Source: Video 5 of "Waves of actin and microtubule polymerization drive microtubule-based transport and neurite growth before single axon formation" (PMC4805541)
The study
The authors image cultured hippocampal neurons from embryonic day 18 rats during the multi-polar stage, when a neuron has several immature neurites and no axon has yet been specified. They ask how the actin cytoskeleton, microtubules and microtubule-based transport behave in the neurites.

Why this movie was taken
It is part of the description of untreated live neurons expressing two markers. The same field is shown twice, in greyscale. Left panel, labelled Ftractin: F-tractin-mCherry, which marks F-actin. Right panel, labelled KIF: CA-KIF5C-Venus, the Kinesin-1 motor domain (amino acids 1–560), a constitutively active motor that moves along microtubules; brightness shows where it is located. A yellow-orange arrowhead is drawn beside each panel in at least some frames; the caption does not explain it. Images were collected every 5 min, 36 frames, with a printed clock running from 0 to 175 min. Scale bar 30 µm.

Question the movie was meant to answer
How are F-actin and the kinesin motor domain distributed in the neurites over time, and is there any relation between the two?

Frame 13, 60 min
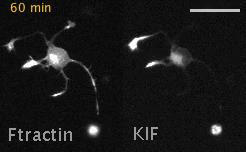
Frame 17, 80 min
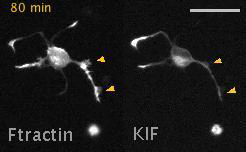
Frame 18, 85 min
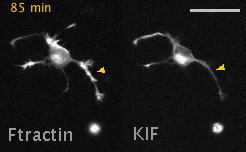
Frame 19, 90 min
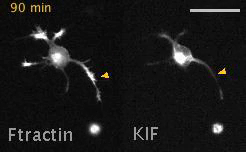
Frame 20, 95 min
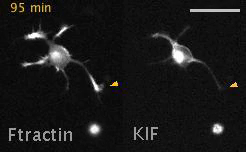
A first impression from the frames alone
Motor spreads through the shafts just before several neurites retract. Seen: at 80-85 min KIF brightens along several shafts at once, while F-actin gathers on the upper soma edge. The long neurite's tip KIF drops by 85 min while its length changes little. By 90 min its distal part has collapsed, and the new and upper neurites have also shortened. Inference: motor loss from the leading tip comes one frame before the large collapse, so it may not be a passive result of shortening. A cell-wide change (contractility, microtubule stability or retrograde flow) could release motor and then allow retraction. Established: in cortical neurons somatic actin waves are followed by myosin-II-dependent retraction of neurites (PMC13538037). The order of motor spill, somatic actin and collapse in one cell is not explained by the background. Focus change or cytoplasmic volume could contribute.

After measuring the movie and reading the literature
Kinesin leaves neurite tips before their fastest shortening
In one cell, in 3 of 3 episodes in which a kinesin-rich neurite shortened sharply, the kinesin marker had already dropped by over a quarter at the tip in the 5-min frame before the fastest shortening, but in the long neurite named here shortening had itself begun with the first motor loss and tip actin fell as well.

What could not be tested comes first: myosin, microtubules and cell volume were not imaged with this cell, frames are 5 min apart, and neither other movie opened can test the order (Video 4 has 15-min frames; Video 2 has no kinesin). Everything below is one cell.

Multipolar neurons lengthen and shorten their neurites while an active kinesin motor wanders between them. The first reader saw motor spill from tips into shafts just before several neurites retracted.

The spill is real. From 75 to 90 min the long upper-left neurite's outer half falls from 21,312 to 40 units while the soma rises from 25,295 to 49,044. Its shaft brightens, actin on the upper soma rim climbs from 33 to 95, and a bead shows no focus change.

The stated order is only partly right. The neurite does not keep its length: 37.1, 33.7 and 30.6 um at 75, 80 and 85 min, so shortening starts with the first motor loss, and tip actin falls alongside. Nor is the spill simultaneous: the new neurite had been losing motor since 60 min, and the right shaft was filling behind actin waves.

A weaker version survives. In 3 of 3 sharp shortenings of motor-rich neurites, tip motor dropped by more than a quarter in the frame before the largest step. Tip motor change predicts length change one frame later (rho 0.44 and 0.65), not the reverse. Against this, tip actin leads equally in the long neurite, total kinesin does not lead there, the moving tip zone can create some lag, and the bottom neurite shows none. One of four large motor losses was accompanied by lengthening. Neurites with little motor also stayed long or shortened, so motor loss is not shown to cause retraction.

The somatic wave coincides with the named event, but as a rule it is weak here: 3 of 9 base-actin rises and 1 of 3 rim episodes went with shortening over 2 um. Published work links such waves to myosin-II-dependent retraction; in this cell that is inference.

The likeliest account is the source paper's: transport into a neurite is transient, decays, and retraction follows, with kinesin returning through the soma. The paper shows retrograde kinesin exit and a volume control, but I found no count of exit against shortening. What remains new is that small timing, in three episodes of one cell.

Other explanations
Probabilities overlap because mechanisms can combine.
A. Somatic actin wave and myosin-II contraction drive retraction, motor return secondary (about 30%; likelier for the named event alone). FOR: rim actin 33, 54, 95 as the long neurite shortens; published (PMC13538037, PMC5741660). Upper-right neurite shortened at 85-90 min with tip KIF under 160, and the long neurite at 155 min with tip KIF about 300, so large motor loss is not needed. AGAINST: 3 of 9 and 1 of 3 counts; no myosin marker.
B. Motor loss itself triggers collapse (about 10%). FOR: order in 3 of 3, lag test. AGAINST: long neurite held 30-33 um at 135-150 min with tip KIF under 900; bottom neurite lost 75% by 50 min while longer than at 0 min; motor-poor retractions above.
C. Microtubule retrograde flow or density cycles remove motor and shorten neurites (about 25%). FOR: published; forced speed-up causes microtubule loss and retraction (PMC9635824). AGAINST: not imaged; flow was the same in neurites with and without caKIF5C.
D. Volume or passive emptying explains most shaft brightening (about 25%). FOR: tip F-actin falls too; shaft gain at 7-14 um is equal, 4.1-fold in both channels. AGAINST: at 14-21 um KIF 6.1-fold, F-tractin 3.5-fold (both).
E. Tip-zone coupling or saturation creates the lag (about 25%). FOR: total KIF does not lead in the long neurite. AGAINST: fixed zone leads 0.50 in the new one.
F. Focus, exposure or drift (under 3%).

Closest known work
NEAREST: PMC13538037 (opened). Same: somatic ARP2/3 actin waves accompanied by myosin-II-dependent retraction of neurites, including the one next to the wave, in cultured hippocampal as well as cortical neurons; truncated KIF5C enriched in extending neurites. Differs: no timing of tip-motor loss against retraction in passages read; extended figures not viewed.
PMC4805541 (source, opened): transient transport then retraction as a model; exit order not measured in what I read.
PMC5741660 (opened): growth cones retract about 15-20 um towards an arriving wave, abolished by myosin II inhibition. No kinesin seen in passages read.
PMC9635824 (opened): caKIF5C fluctuates; microtubule array flows to soma; faster flow causes microtubule loss and retraction.
PMC9635826 (opened): retrograde microtubule flow keeps kinesin-1 out of most neurites.
PMC4893161 (opened): K560 cycles between stage-2 neurites beyond volume change.
LEFT AS NEW: only the one-frame order of tip-motor loss before the fastest shortening, 3 of 3 episodes in one cell.

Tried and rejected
My first reading, that motor loss does not precede collapse and that a somatic contractile wave is the main cause, was narrowed after the count and lag tests went partly against it. Rejected: focus, drift and exposure. Mask-based geodesic lost faint segments, replaced by a gap-bridging path. Straight-line tip distance hides shortening of the curved neurite. First bead sums were in badly placed windows. Checks stopped with errors after the printed rows; a check supplied the two missing neurites. Upper-right path lengths in a check jump between frames and are weak evidence. Whole-cell KIF not used as mass because of saturation.

